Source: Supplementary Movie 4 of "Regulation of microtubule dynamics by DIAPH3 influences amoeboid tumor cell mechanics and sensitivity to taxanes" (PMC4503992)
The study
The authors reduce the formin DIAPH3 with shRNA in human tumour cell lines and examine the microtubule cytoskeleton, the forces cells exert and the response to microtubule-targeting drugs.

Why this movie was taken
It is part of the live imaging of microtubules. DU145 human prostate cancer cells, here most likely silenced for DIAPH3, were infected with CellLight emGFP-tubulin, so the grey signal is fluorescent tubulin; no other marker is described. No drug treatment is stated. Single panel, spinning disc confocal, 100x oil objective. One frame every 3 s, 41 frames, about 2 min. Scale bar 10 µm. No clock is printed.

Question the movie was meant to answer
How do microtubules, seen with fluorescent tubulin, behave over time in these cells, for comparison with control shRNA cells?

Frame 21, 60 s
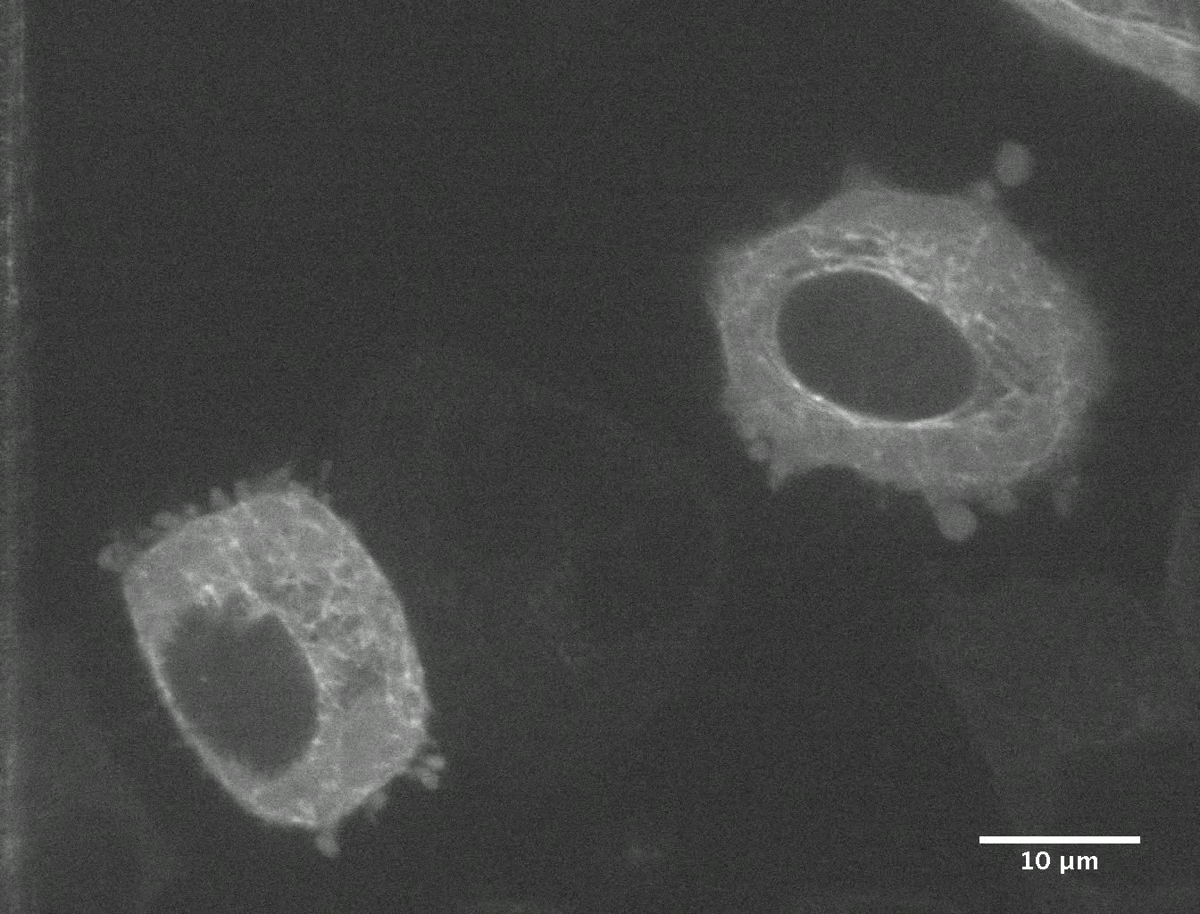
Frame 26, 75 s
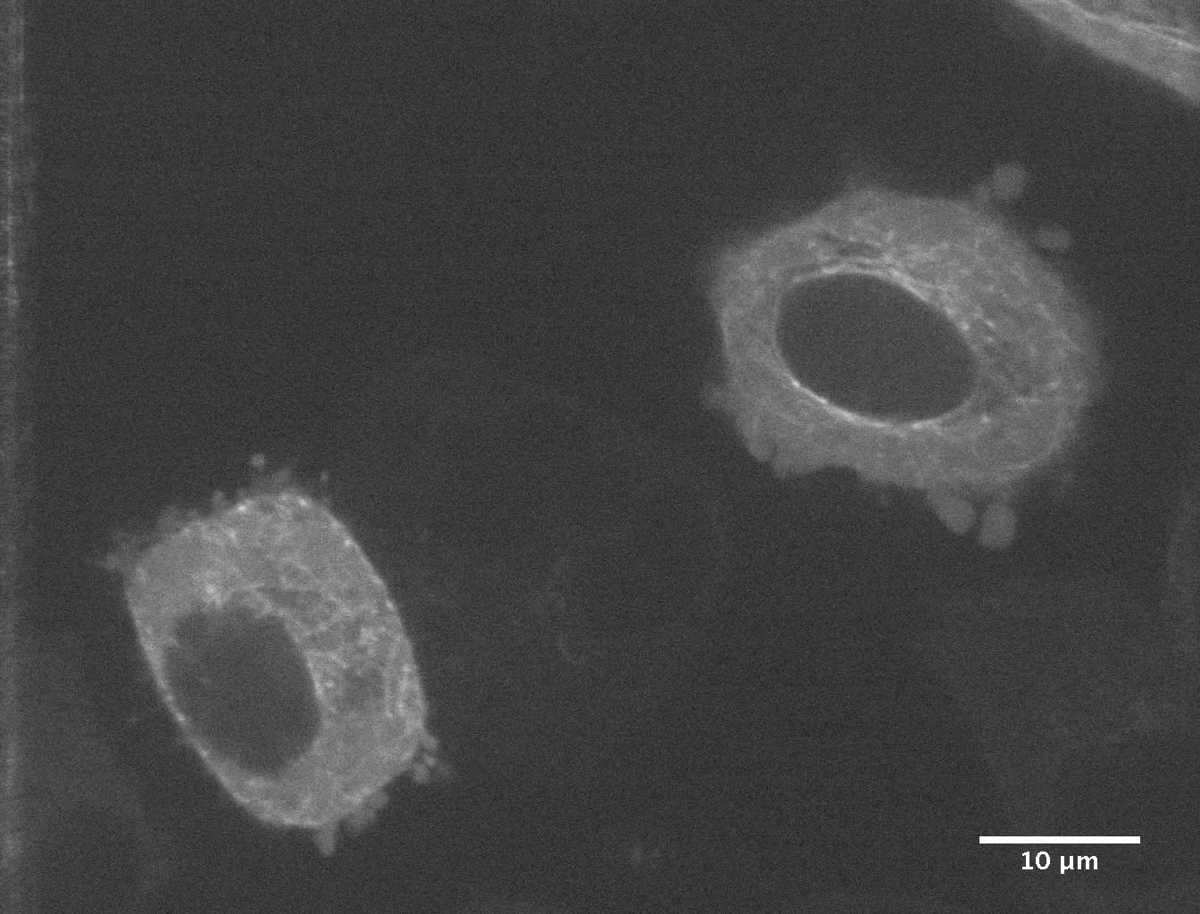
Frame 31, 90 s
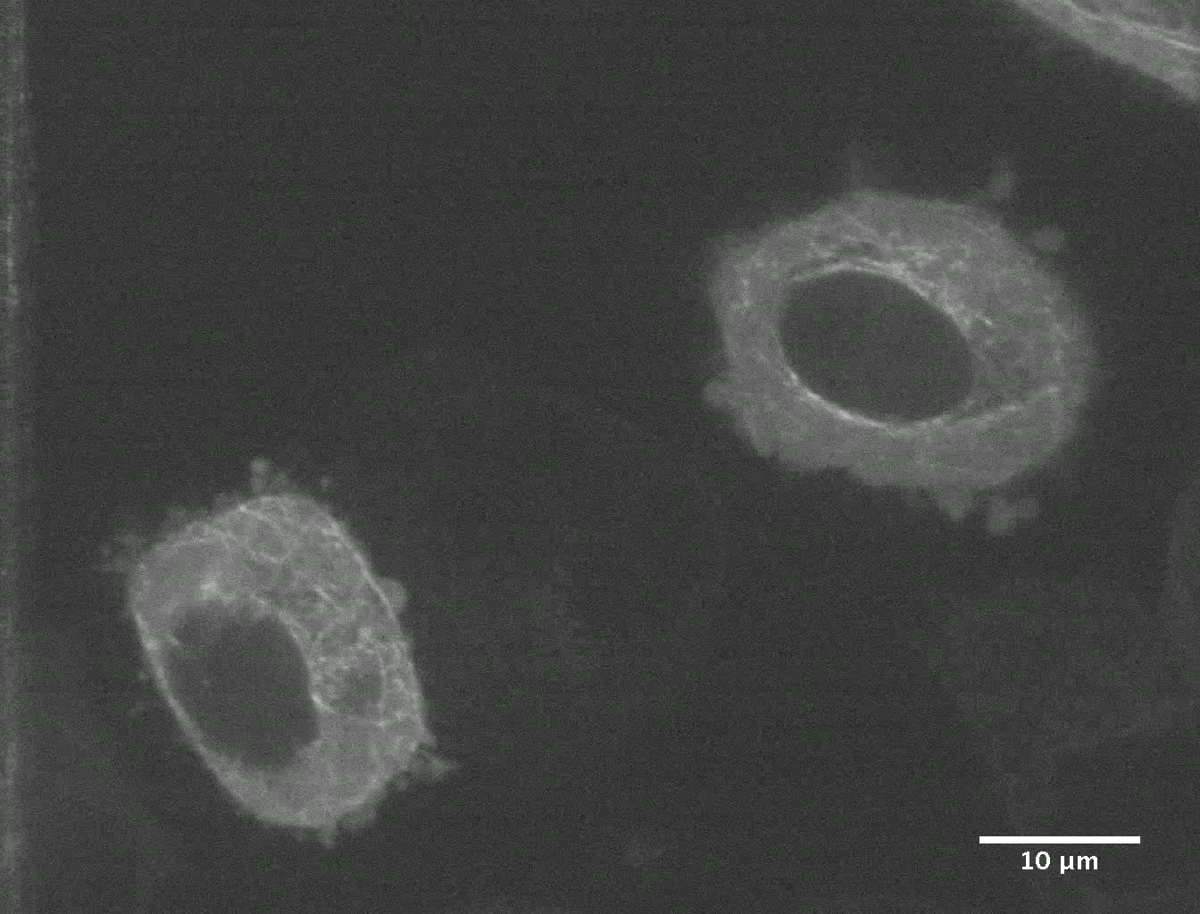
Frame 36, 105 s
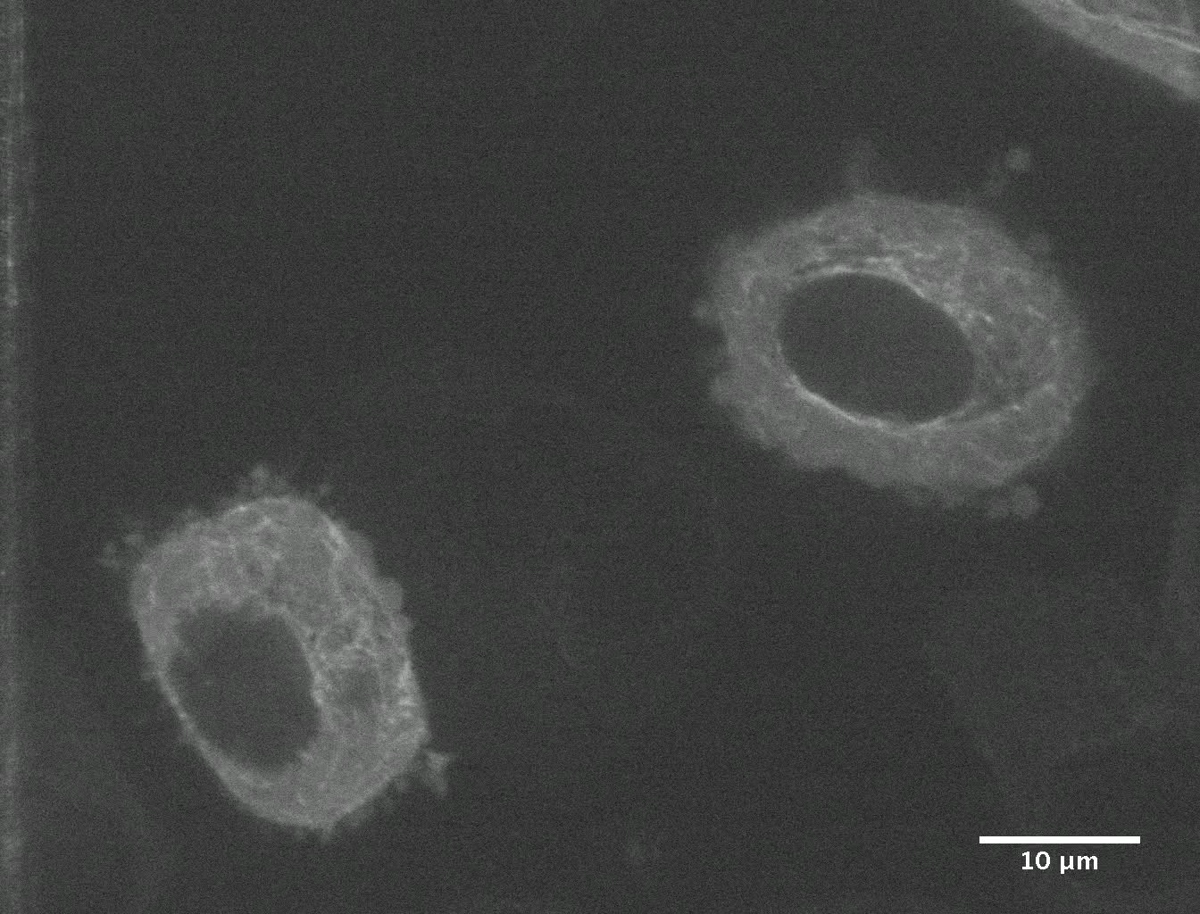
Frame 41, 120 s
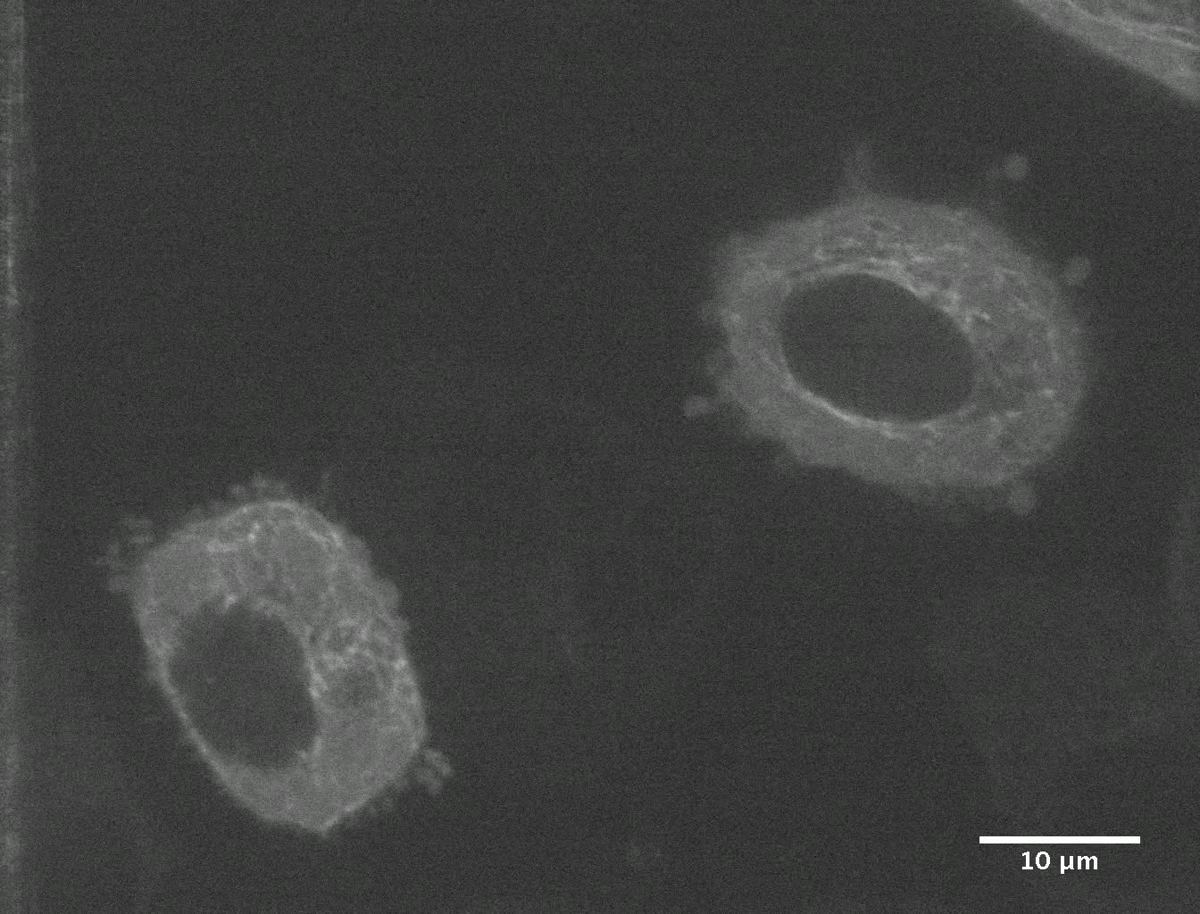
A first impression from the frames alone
A retracted bleb is replaced by a distal bud at almost the same place where the first sphere stood. Seen: the sphere fills at about 51 s, moves roughly 1 µm or more toward the cell and dwindles by about 99 s. From 102 s a smaller bud stands about 2 µm farther out, back at nearly the first sphere's position, and stays there to the end while the cell body itself has drawn in. Inference: the site looks fixed to the substrate rather than to the cell. A retraction fibre or membrane tube anchored to the coverslip may act as a conduit that repeatedly inflates at its far end. Ordinary re-blebbing after retraction would be expected at the cell surface, so this would be a different kind of reuse. Contents pinched along a stretched tube (pearling), or a separated vesicle stuck to the glass, would look similar. It also bears on vesicle shedding, because a bud on a thin stalk could be its precursor. Positions are judged by eye from the frames.

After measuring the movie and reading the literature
A second bubble appears where one stood
In one blebbing cancer cell a small bubble appeared within about a third of a micrometre of where an earlier bubble had first swollen some 50 seconds before, but a test across five cells gave no support for the idea that such sites are fixed to the glass.

The test that the interpretation needs came out without support. If sites were fixed to the glass, earlier bleb positions should predict later ones better in the frame of the glass than when moved with the cell edge. Over 55 later blebs in five cells they did not: below 1 µm there were 8 matches on the glass and 7 or 9 with the cell, depending on the edge threshold; medians were equal within 0.1 µm. The tests for a tube, adhesion and refilling cannot be run with one tubulin channel and one plane.

The observation itself is sound, for one event in one cell. A sphere appears at 48 s, swells, then shrinks and moves about 2 µm toward the cell by 99 s. Its first position falls to near background. At 102 s a new, smaller bud appears 0.2-0.3 µm from the first onset and stays until the end, drifting about 0.5 µm. Stage drift is negligible, and the rise is far above that of empty spots. A third, earlier bleb lay about 0.7 µm inward.

Whether this place belongs to the glass or to the cell is undecided here. The predicted mismatch for a cell-fixed site is 0.25 µm at one edge threshold and 0.77 µm at the other, against 0.23 µm for the glass. The best parallel, a faint bud in the sister movie, fits the glass better at both thresholds and is real against 42 empty spots. That makes two candidates among five pairs closer than 0.5 µm. Five of 55 is a weak excess over local jitter and is lost at a stricter detection threshold. Matches as close as 0.3 µm are not more frequent than chance (1 of 55, p=0.21).

The controls give no comparison. In one, the detector missed visible blebs; in the other it mostly followed a wandering body that appears and disappears. That body also warns that a sudden round signal may be an object entering focus. No effect of DIAPH3 is claimed, and the cell identity rests on file order.

I favour repeated blebbing from a persistent outlying base, about 60%; an anchored, re-inflating fibre keeps about 15%. The source paper uses the movies for microtubules and does not report bleb position. Swellings on retraction fibres that shrink back, and cyclical blebs, are known. A membrane dye, z-stacks and bleaching of the bud would decide.

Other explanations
1. Anchored fibre or tube that inflates at its far end, about 15%. For: 0.23 µm against 0.77 µm at the 50% edge; in movie s4 a faint bud returns 0.42 µm from the onset of an earlier bleb, against 0.98-1.26 µm if cell-fixed; its rise of 2.7 exceeds all 42 empty spots (maximum 0.86). Against: no advantage of the glass frame over 55 events; this case is 0.23 against 0.25 µm at the 30% edge, so undecided; bud drifts 0.5 µm; no fibre resolved. 2. Chance match, about 15%: matches below 0.3 µm over all cells, 1 of 55 against 0.24 expected, p=0.21; within this cell p=0.074; the case was also picked because it matched. 3. Object entering the focal plane, an unrelated bleb or a drifting vesicle, about 10%. A bright round body appears, disappears and wanders in the control movie s3, so sudden appearance alone does not show inflation; against it, the bud keeps near one place for 18 s beside the faint blob. 4. Drift, splice or bleaching: not the cause.

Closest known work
Nearest: PMC9950420 (passages opened): swellings on retraction fibres form and shrink back; on tubes pulled from membrane vesicles they vanish within 29-73 s. Same: transient swellings away from the cell body. Differs: tubes are shown there, not here; no repeat at one point in the passages read. PMC4632591 (passages opened): cyclical bleb expansion and retraction; fits the favoured reading. PMC7617726 (passages opened): premigrasomes shrink back; tension or pressure can start them. PMC10165398 (passages opened): fibre tips stay in mitotic rounding but slip after Accutase. PMC3989058 (passages opened) and PMC7817837 (keyword passages): no match found. Abstract only: PMC5532237, PMC4484459. Left as new: only the close positional match of two outlying buds in one cell, with one faint parallel.

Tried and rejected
Withdrawn: my earlier statement that control s3 had 15 onsets with no close reuse. Viewing the frames shows that many of these detections are a wandering bright body outside the cell, not blebs. Control s2 shows blebs by eye but the detector found none, so it is no negative. The random-angle null (5 of 55 against 0.7 below 0.5 µm, p=0.001) ignores blebbing sectors; local jitter replaced it. At a looser detection threshold, 8 of 80 against 3.7 (p=0.028) below 0.5 µm and 16 against 12.9 (p=0.20) below 1 µm. Edge retreat in pairs chosen for closeness is biased; replaced by the all-event test. The neighbouring bleb site was not reused: next bud 2.3 µm away. Registration on the dim cell was unreliable.

